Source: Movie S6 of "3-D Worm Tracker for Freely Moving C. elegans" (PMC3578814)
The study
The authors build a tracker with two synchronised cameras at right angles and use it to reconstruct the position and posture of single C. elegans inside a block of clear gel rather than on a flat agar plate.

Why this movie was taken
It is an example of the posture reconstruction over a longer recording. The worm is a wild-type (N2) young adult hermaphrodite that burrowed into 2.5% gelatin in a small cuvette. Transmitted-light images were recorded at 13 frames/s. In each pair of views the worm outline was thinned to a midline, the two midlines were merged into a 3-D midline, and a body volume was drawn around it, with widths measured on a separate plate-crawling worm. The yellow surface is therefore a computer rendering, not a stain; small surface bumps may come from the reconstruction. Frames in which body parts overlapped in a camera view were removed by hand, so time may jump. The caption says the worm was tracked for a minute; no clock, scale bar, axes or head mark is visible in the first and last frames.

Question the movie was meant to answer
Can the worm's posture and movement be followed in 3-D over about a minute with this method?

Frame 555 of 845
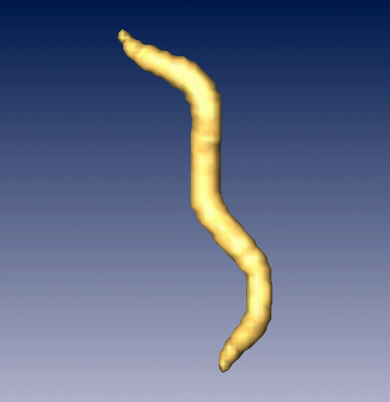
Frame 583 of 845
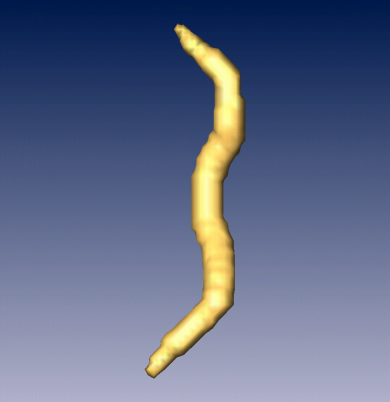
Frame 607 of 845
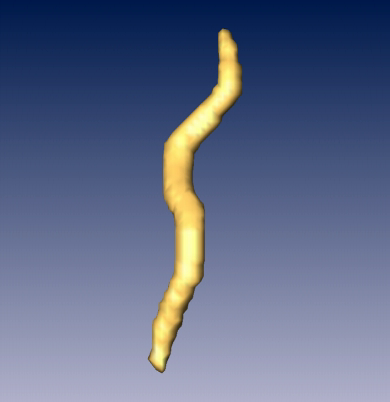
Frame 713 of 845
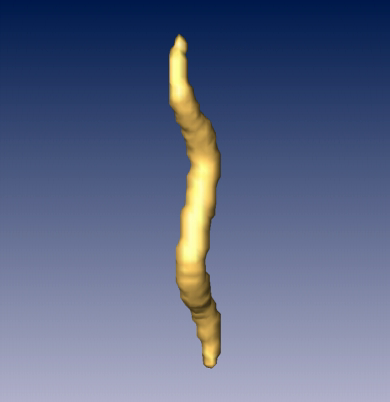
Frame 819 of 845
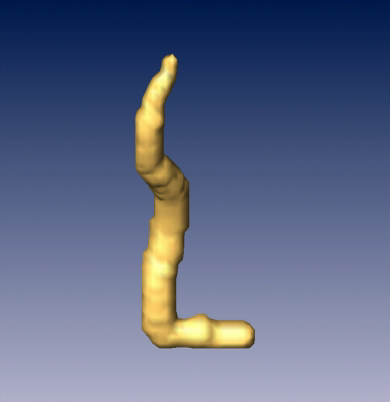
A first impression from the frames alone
A slow single-arc sideways bend appears while shorter-spaced depth tilts continue, as if the worm steers across its undulation plane. Seen: around frame 676 the worm shows one broad sideways arc over most of its length instead of the usual nearly two waves. Light and dark stretches still alternate along it at shorter spacing, and the notes report that tilted stretches kept climbing. Over frames 652-713 the tip-to-tip axis changes from leaning one way to slightly the other. Inference: ordinary undulation continues in depth, while a slower, longer curve in the perpendicular direction changes heading. This would be a lateral turn, probably begun by the head and followed by the body. A mixture of roll and pitch, or a weak sideways remnant of one tilted wave, could also make a broad arc.

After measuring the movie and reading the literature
Sideways arc mostly reflects rotating bending plane
In one brief event, a burrowing worm shows a broad sideways arc that is best explained by the plane of its ordinary body waves rotating past the viewing direction, with at most a weak real sideways curve added.

What cannot be tested comes first: this movie is a rendered single view, so the true 3-D curvature and the path through the gel cannot be recovered. Depth is read from shading, and everything below about plane rotation rests on one event in one worm.

A worm burrowing in gel passes bends along its body. They appear as sideways curves when the bending plane faces the viewer and as light and dark bands when they point in depth. The first reader saw one broad sideways arc near frame 676 while the bands continued, and proposed slow steering across the undulation plane.

The arc is real: curvature has one sign over at least three quarters of the body at 673 and 677, and the axis turns from +12.6 to -5.9 degrees. It is not standing. It travels from the lower end (frame 649) to near the upper end (689) and lasts 28-36 frames at each place. The bands slow too, with unchanged spacing along the body.

The sideways wave fades and returns with its phase reversed relative to the depth bands, by about 160-175 degrees at 5 of 5 positions along this one wave. In simulations, steering without plane rotation rarely exceeded 37 degrees, whereas rotation through the line of sight gave about 147. A rotating wave explains about half the variance; a fixed wave with a slow arc at most 13%. So rotation is the likely main cause, about 70%.

Some measurements go the other way. Half the variance is unexplained, the mid-body curvature barely dips where two merged half-waves should part, and a small same-sign extra arc helps at 5 of 5 positions, though the penalised gain is slight. Weak steering therefore remains possible. Nor is the net curve unusual: 19% of other frames reach it.

Similar postures occur in 3 of 4 other movies, one measured and two judged by eye; the phase reversal was tested in none. Other near edge-on moments in this movie rarely give a lasting arc.

The source paper already shows both ingredients: Figure 4B has nearly parallel bends while heading leaves their plane by 40 then 80 degrees, and Figures 4A and 5C show changing bend planes. Figure 3 shows a similar view pair during plain forward crawling, so an arc alone is not evidence of turning. PMC6040744 fitted rotation of the oscillation plane in swimming worms. What is left is only a measured example; roll, twist, head control and any effect on the path are untested.

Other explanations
1. Slow steering curve independent of undulation, the reader's view, as main cause (about 20%). For: same-sign residual bump at 5 of 5 positions, incomplete dip, 18 deg axis change, strong S5 / Fig 4B case. Against: does not predict the phase reversal (simulated 95th percentile 37 deg, seen about 160-175); fixed wave plus slow arc explains at most 13%; the arc moves with the wave. Both may be present together.
2. One tilted planar wave seen in projection, no plane rotation (about 5%). For: projected length falls after 700. Against: a fixed plane cannot reverse phase between its two components.
3. Reconstruction, editing or shading artefact (about 5%). For: overlap frames were cut by hand and same-height rows are averaged. Against: no discontinuity at 620-730; S1 and S3 raw views show similar postures, although these do not validate this event.

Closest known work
PMC3578814 (opened, source): nearest. Same: out-of-plane heading change with parallel bends (Fig 4B), changing bend plane (Figs 4A, 5C). Left as new: only the measured phase reversal in this one S6 event.
PMC6040744 (opened): in swimming worms the oscillation plane rotates, fitted by a product of two cosines with k about 8.5; same projection effect, but in buffer, not gel, and no turn.
PMC4424945 (opened in part): same group, 3% gelatin; non-planar posture correlates with forward curving rate (r=0.28), head muscle mutants curve more. No single-event decomposition.
Other papers were seen only as search abstracts.

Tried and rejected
Standing single arc: rejected, it propagates. Fixed-plane wave plus slow arc: poor fit. Frame cut or duplicate: none at 620-730. Alternative band matching: not supported by spacing or hidden-band check. Time-smoothed curvature: only weak patches, net level not unusual (19% of other frames reach it). S3 right-view trace failed after 125. Episode 339-459 contains an apparent pause (about 408-430) and was not used as a second phase test; other near edge-on episodes were not phase-tested.

